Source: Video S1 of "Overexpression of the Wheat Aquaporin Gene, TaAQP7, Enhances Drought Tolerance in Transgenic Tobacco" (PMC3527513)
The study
The authors clone TaAQP7, a wheat gene of the PIP2 aquaporin subgroup, and examine its water channel activity, expression, protein location and role in drought stress in transgenic tobacco.

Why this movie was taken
It belongs to the water channel assay in Xenopus laevis oocytes. Stage VI oocytes, with the follicular layer removed, were injected with 50 nl of TaAQP7 cRNA (1 mg/ml) or water, kept 48 h at 18°C in ND96, then moved to five-fold diluted ND96 (hypo-osmotic) and filmed at room temperature with a microscope video system. Upper row, three oocytes (called yellow in the caption): water-injected control. Lower row, three oocytes (called blue): TaAQP7 cRNA. No fluorescent marker is described, and the paper does not explain the two colours. Printed clock: 16 ms to 1800.954 s (about 30 min). The paper states images every 30 s; the spacing of the movie frames is unsure. Scale bar 1 mm.

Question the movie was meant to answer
How do oocytes of each group behave over time in the diluted medium, and do the groups differ?

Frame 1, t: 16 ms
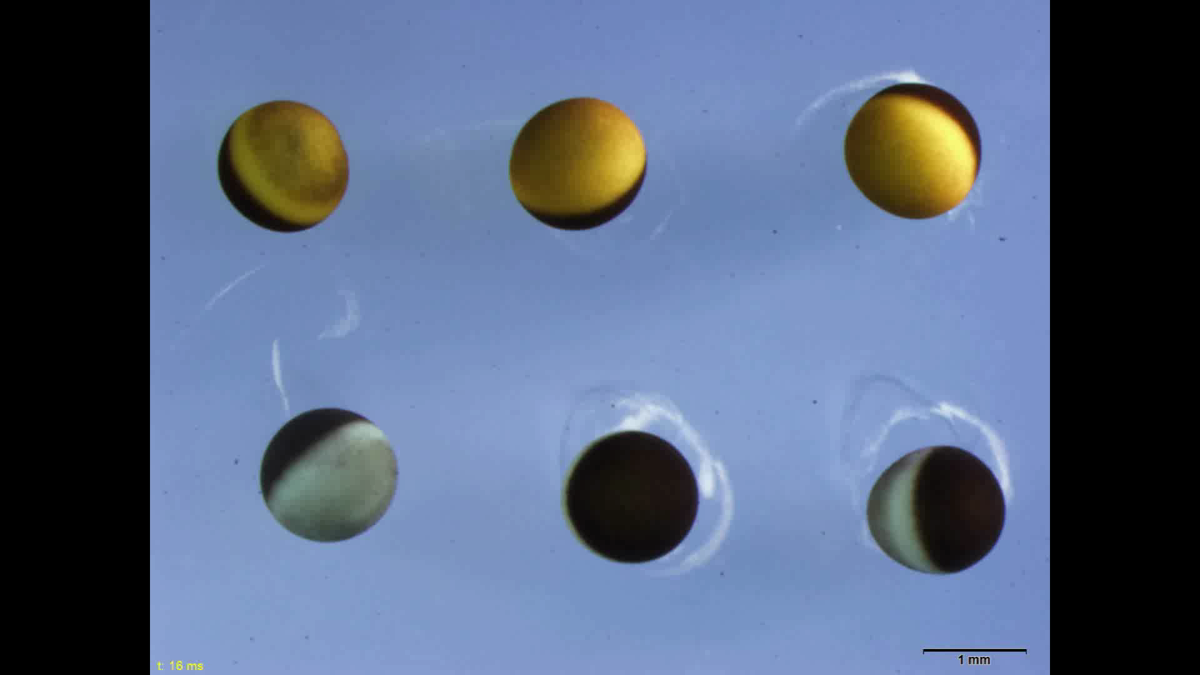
Each of these six cells is a full-grown Xenopus oocyte with a pigmented animal half and a pale, yolk-filled vegetal half, and it works here as a living osmometer. Frog oocytes are known to have low native water permeability, so little water crosses the lipid membrane even down a steep gradient. The lower three have had 48 h to translate TaAQP7 cRNA. If the protein folds and reaches the plasma membrane, its tetramers, with one pore per monomer, should give water a faster route. The upper three, injected with water, report the oocyte's own permeability.

Five-fold dilution leaves the cytoplasm much more concentrated than the bath, so water is driven inward in both groups; the swelling rate will show how easily it enters. The folded plasma membrane can supply area, while the vitelline envelope, probably still present after follicle removal, resists expansion.

At the start, all six oocytes are intact and smooth-edged, about 1.3 mm across, typical of stage VI, with no obvious size difference between groups. Pigment boundaries differ because the cells lie at different angles. The vegetal halves differ in hue between rows, perhaps from different donors or staining; that is unexplained and is not evidence of channel activity.

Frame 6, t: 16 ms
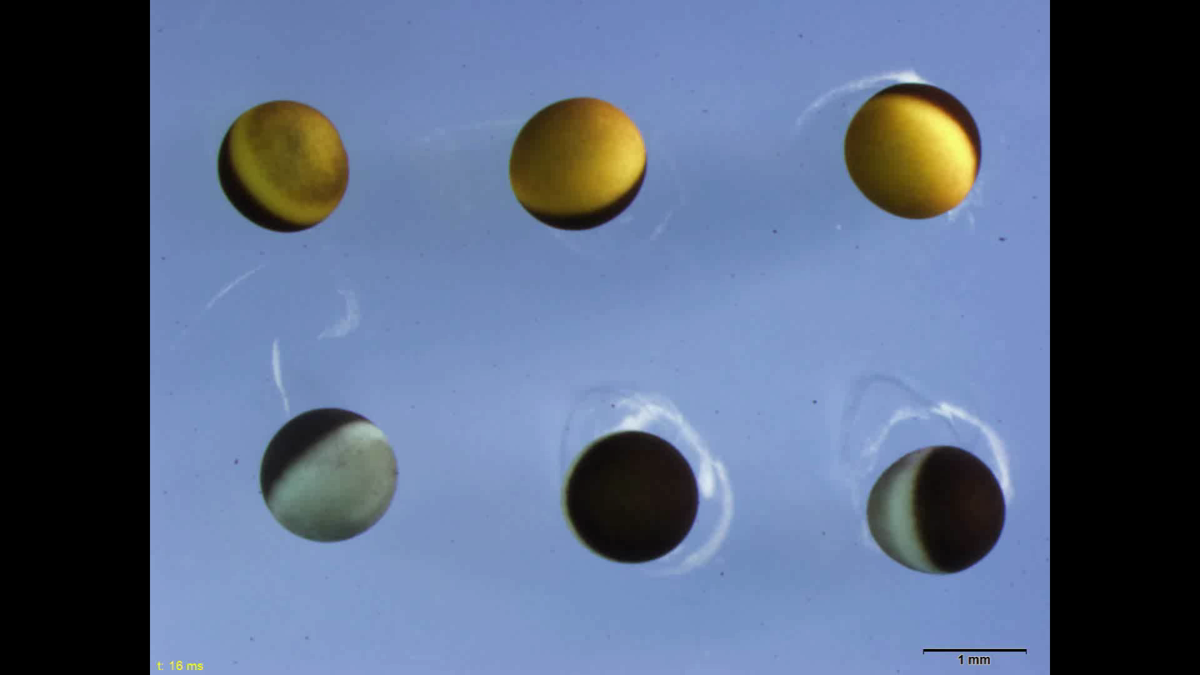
The oocytes have not visibly changed: all six keep the same outline, size and pigment boundary, and the printed clock still reads 16 ms, so this is the same recorded moment held on screen rather than a period of exposure to the diluted bath. The unchanged volumes therefore say nothing yet about water permeability in either group, and cannot be read as resistance to swelling in the controls or as a lack of channel activity in the TaAQP7 oocytes. What they give is the starting diameter of each cell, against which its own later swelling can be judged. Some water may already have entered between transfer and the first image, a delay the clock does not reveal, so this baseline is probably close to, but not necessarily exactly, the isotonic volume.

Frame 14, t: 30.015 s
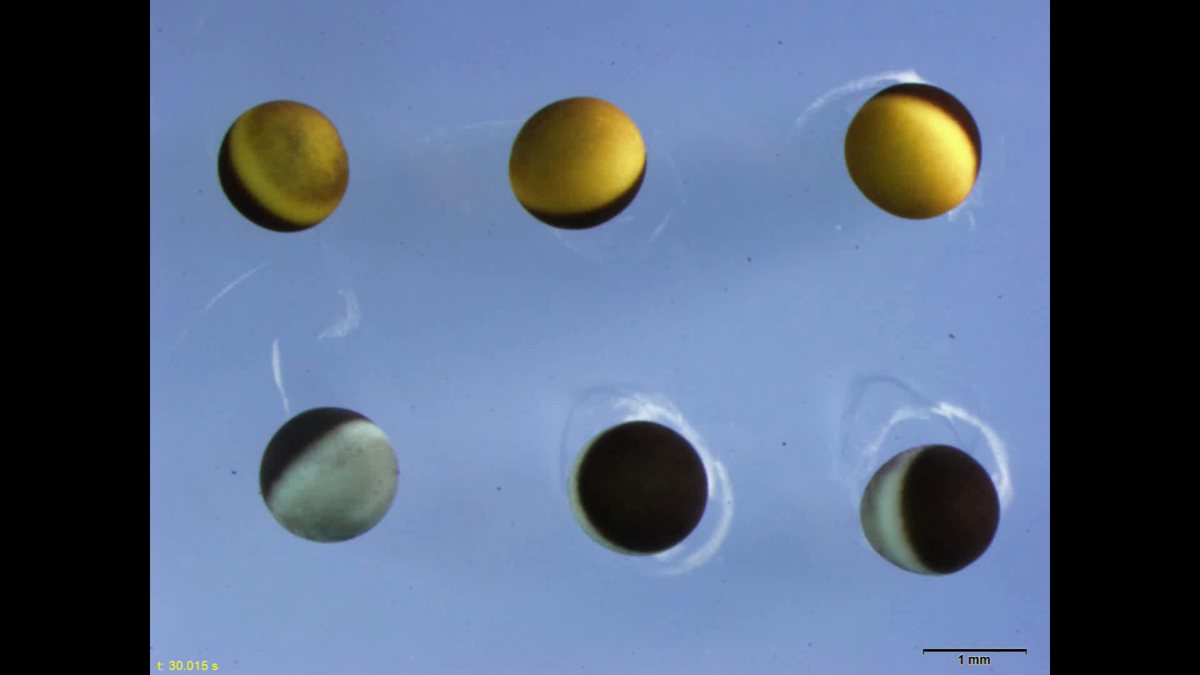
The three TaAQP7 oocytes may have begun to take up water faster than the controls, but after 30 s the evidence is slight. Their outlines look about 1-2% wider, close to the limit of measurement, while the water-injected cells keep their diameter. Because volume follows the cube of diameter, this would mean roughly 3-6% more volume, a plausible early rate for an oocyte with working aquaporins in its membrane. Later images must confirm it.

The clearer change is that two TaAQP7 oocytes rolled. The middle cell shifted toward its right-hand neighbour and exposed more vegetal rim on its trailing side, while the right-hand cell moved the opposite way and its animal half turned with it. Settling of the dense vegetal yolk or bath flow probably caused this, so rolling is not a sign of channel activity. It also changes the profile facing the camera, which makes small size differences in these two cells less certain. All six surfaces remain intact.

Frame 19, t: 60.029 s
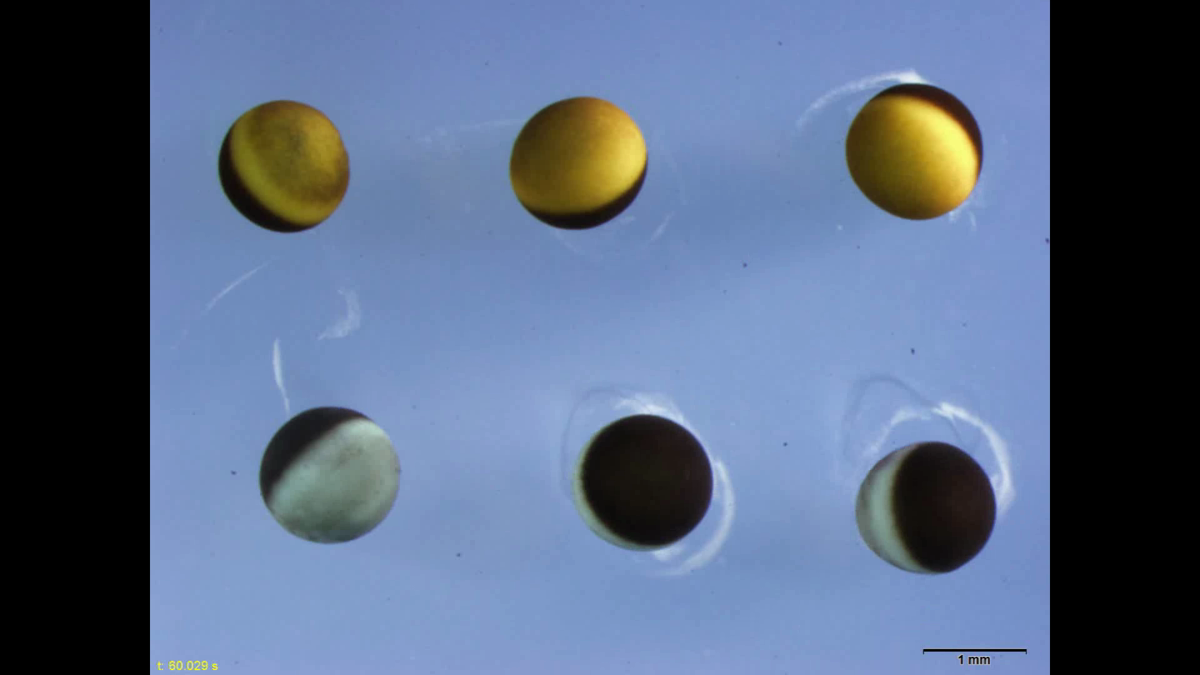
The TaAQP7 oocytes are probably still taking up water, and a second small step in the same direction makes the early hint of swelling more believable. The left-hand cell is the best witness because it did not roll: its pigment boundary stays put while its far edge moves outward by about 1%, or roughly 3% in volume over 30 s. Its two neighbours also seem slightly larger, but less certainly, because they keep rolling toward each other.

The water-injected oocytes show no measurable growth, only a slight drift. They need not be watertight: at the low permeability known for native oocytes, 30 s of inflow would widen a cell by only a fraction of a percent, below what can be resolved here.

A group difference therefore fits extra water pores in the TaAQP7 membranes, though each step is near the measurement limit. All six surfaces remain smooth and unbroken, so no membrane has visibly reached its limit.

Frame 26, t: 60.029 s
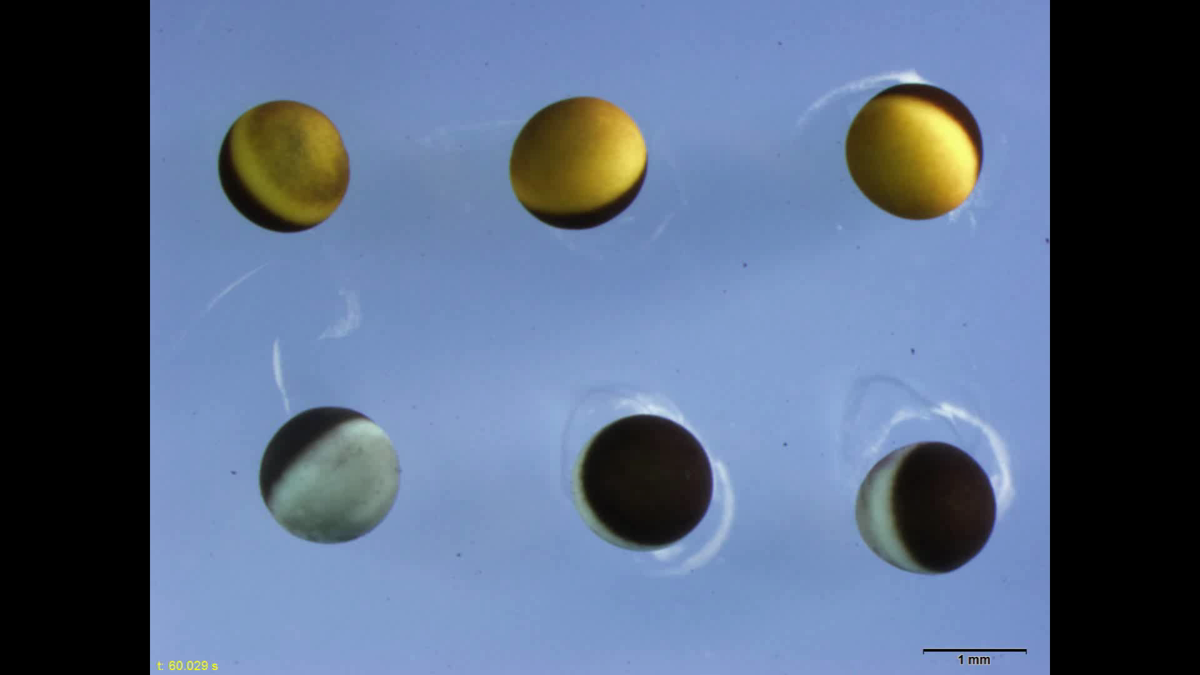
None of the six oocytes changed: the clock still reads 60.029 s and every outline and pigment boundary coincides, so this is the same recorded moment held on screen. No further exposure to the diluted bath has passed, and the stillness does not mean that water entry has stopped in the TaAQP7 cells or that the controls are resisting it.

Because it is the same image, it adds no independent test of the measurement. The better yardstick is the control oocytes, whose outlines differ by at most about 0.4% between the separate images at the start, 30 s and 60 s. The left-hand TaAQP7 cell has widened by about 2% over the same minute, so its growth is unlikely to be image noise, although a slight tilt of the cell could still contribute. At this moment the oocytes of both groups measure about 1.3 to 1.4 mm across, and their sizes nearly overlap. Any extra permeability from TaAQP7 must therefore be judged from each cell's growth against its own starting size.

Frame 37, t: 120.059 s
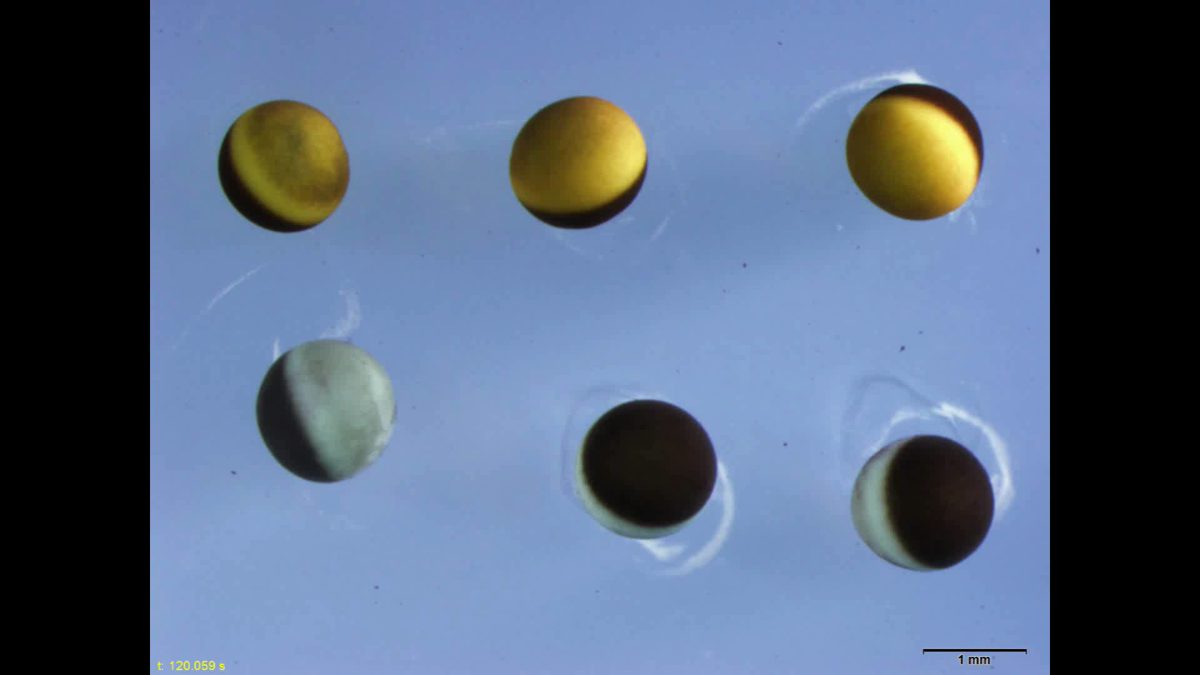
The TaAQP7 oocytes are still taking in water. Over this minute all three grow by roughly 2% in mean diameter, or about 5-7% in volume, while the water-injected cells keep their outlines within measurement error. The middle and right-hand TaAQP7 cells widen in both directions, which tilting alone explains poorly. The same driving force acts on both rows, so the widening gap suggests a faster water path in the cRNA-injected membranes, most simply functional TaAQP7 pores. The movie does not show the protein itself.

The left-hand TaAQP7 oocyte grew slightly in place up to 90 s, then rolled about 0.6 mm toward the control row by 120 s, its pigmented half turning with it. Swelling may have shifted its balance or its contact with the dish, but bath flow could do the same. It is no longer the steady witness it was, since its larger height now comes from a different profile. All six surfaces stay smooth, so the TaAQP7 membranes and envelopes still accommodate the added volume.

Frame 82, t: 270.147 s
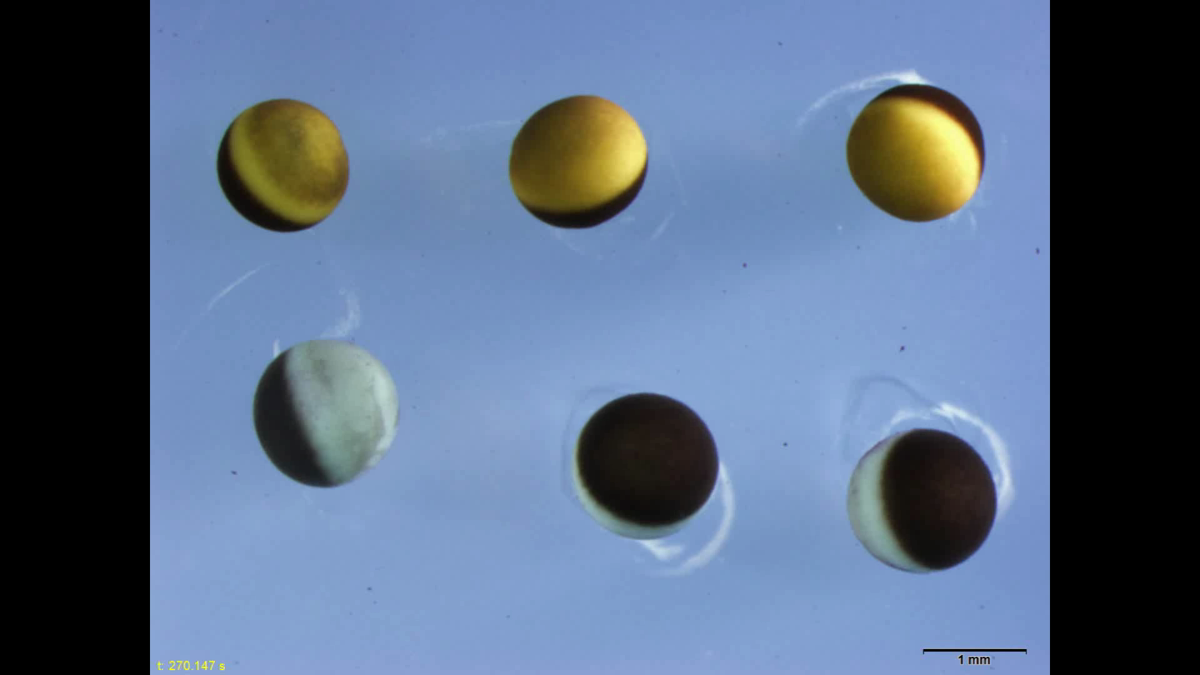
The TaAQP7 oocytes keep swelling because water still enters down a large osmotic gradient. Over these 150 s all three widen step by step by about 4-5% in diameter, or roughly 12-15% in volume. Their pigment boundaries hold almost the same orientation, so rolling no longer explains the change, and the left-hand cell is again a useful witness.

The pace, about 5% of volume per minute, is close to the earlier estimate. That is expected: even a quarter more volume would only cut an initial five-fold concentration difference to about four-fold.

The water-injected oocytes grow by at most 1% in diameter, near the measurement limit, which fits slow entry through native membrane. Functional TaAQP7 pores remain the simplest explanation for the gap, though an unexplained batch difference is not excluded. The swelling cells stay round and show no leakage, probably because unfolding microvilli supply area to a membrane that can barely stretch.

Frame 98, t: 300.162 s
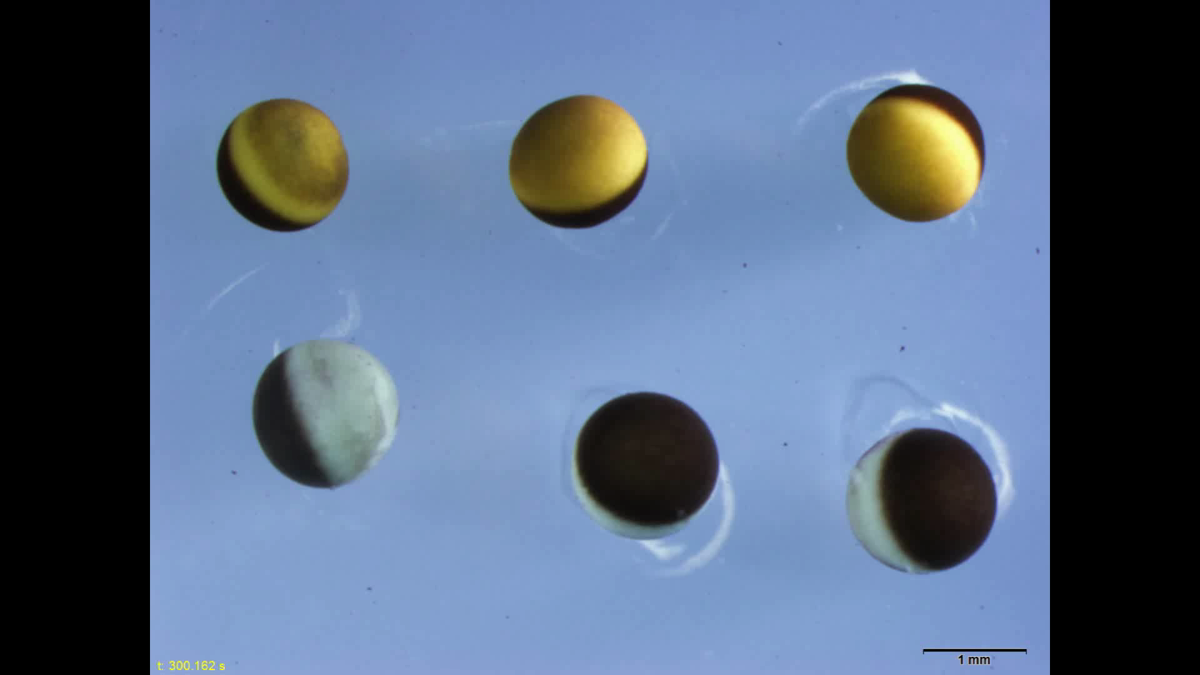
The TaAQP7 oocytes are still taking in water, and the middle one may be showing its first local weakness. Each of the three widens by roughly 0.5-1% in 30 s, or about 2-3% in volume. That step is near the measurement limit but matches the earlier pace, so there is no sign yet that the vitelline envelope is halting inflow. The controls keep their outlines under the same gradient.

On the middle TaAQP7 cell, a small pale speck now interrupts the dark animal surface near the vegetal rim. The right-hand cell may have a fainter one on its pale side. Pressure could be parting the pigmented cortex there, perhaps where the injection needle entered, and letting yolky cytoplasm show. A particle on the surface would look similar, and the speck appears in only one recorded image. The cell stays round and does not shrink, so it has not burst. If the speck is a breach, it should enlarge or release yolk.

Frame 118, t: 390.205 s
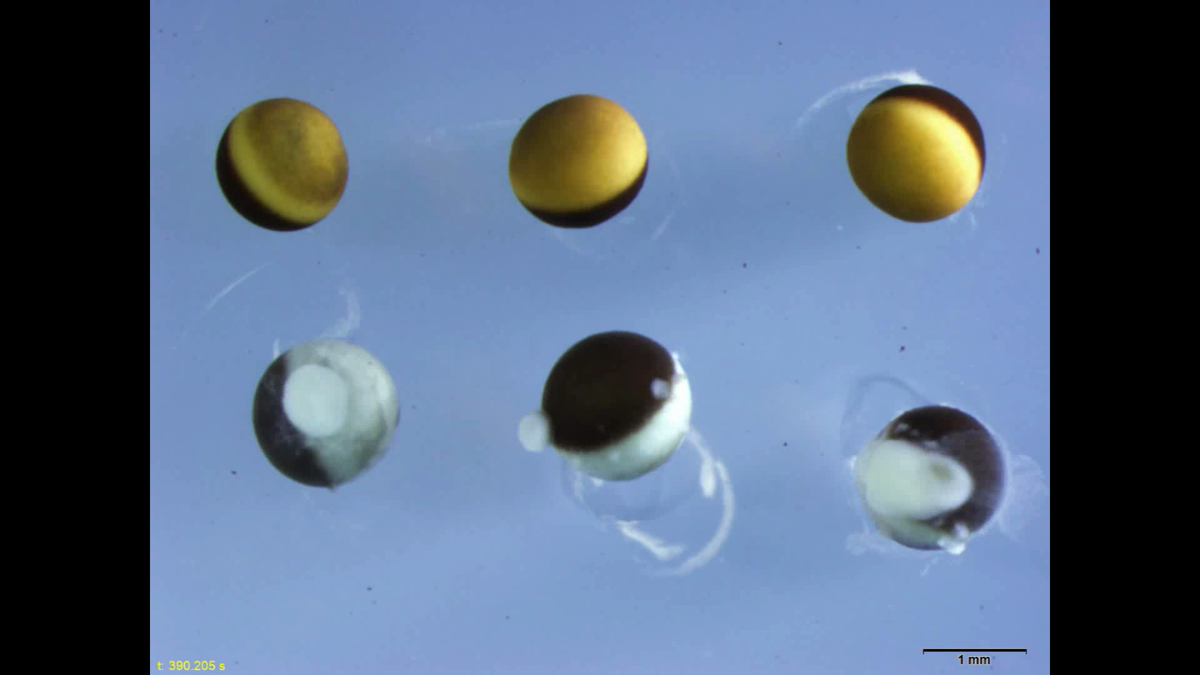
The TaAQP7 oocytes have outrun what their surfaces can contain and are rupturing. The right-hand cell fails first: by 330 s it has rolled, carries several pale specks along its pigment boundary, and already extrudes pale lumps at its underside with a haze beneath. By 360 s a broad mass of yolky cytoplasm pours over its animal half, and by 390 s a thin cloud spreads into the bath. The left-hand cell, intact at 330 s, extrudes a rounded mass that grows to about 0.6 mm. On the middle cell, which rolls as well, the speck enlarges and a second site buds out to about 0.3 mm, so the speck was probably a true weak point. Several sites per cell make the needle wound an incomplete explanation.

Failure comes after roughly 30% volume gain, with a strong inward gradient still present. The main outlines stay round and stop growing clearly, probably because leakage relieves pressure while the vitelline envelope holds shape; size no longer reports permeability. The controls remain intact and are only about 1-2% wider than at the start, consistent with slow water entry.

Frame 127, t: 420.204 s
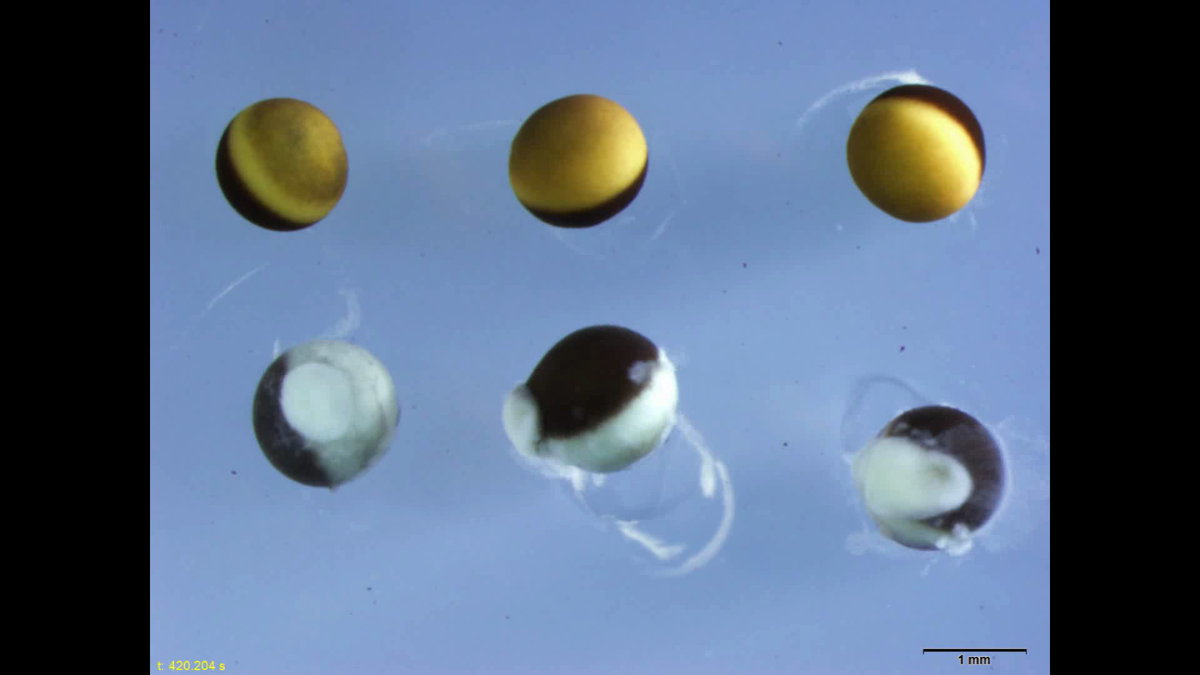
The middle TaAQP7 oocyte is now failing fastest. Within 30 s its small side bud becomes a broad breach about 0.7 mm long, and yolky material trails from its base along the cell's underside. The neighbouring flank flattens, so the cell loses the round profile it had kept, probably as escaping cytoplasm relieves the pressure that tensed its surface. It also shifts about 0.15 mm toward the breach. Recoil should push it the other way, so a change in balance or adhesion to the dish is likelier.

The left-hand oocyte leaks more steadily: its rounded mass widens from about 0.6 to nearly 0.8 mm while the main outline stays put. The smooth edge suggests that cohesive yolk, or perhaps the vitelline envelope, holds it together. The right-hand oocyte's large outflow barely changes, as if most of its pressure is spent.

The controls remain intact. Growth within 30 s is too small to see, but they are now about 1-2% wider than at the start, so water is entering slowly and seven minutes in this medium alone does not rupture them.

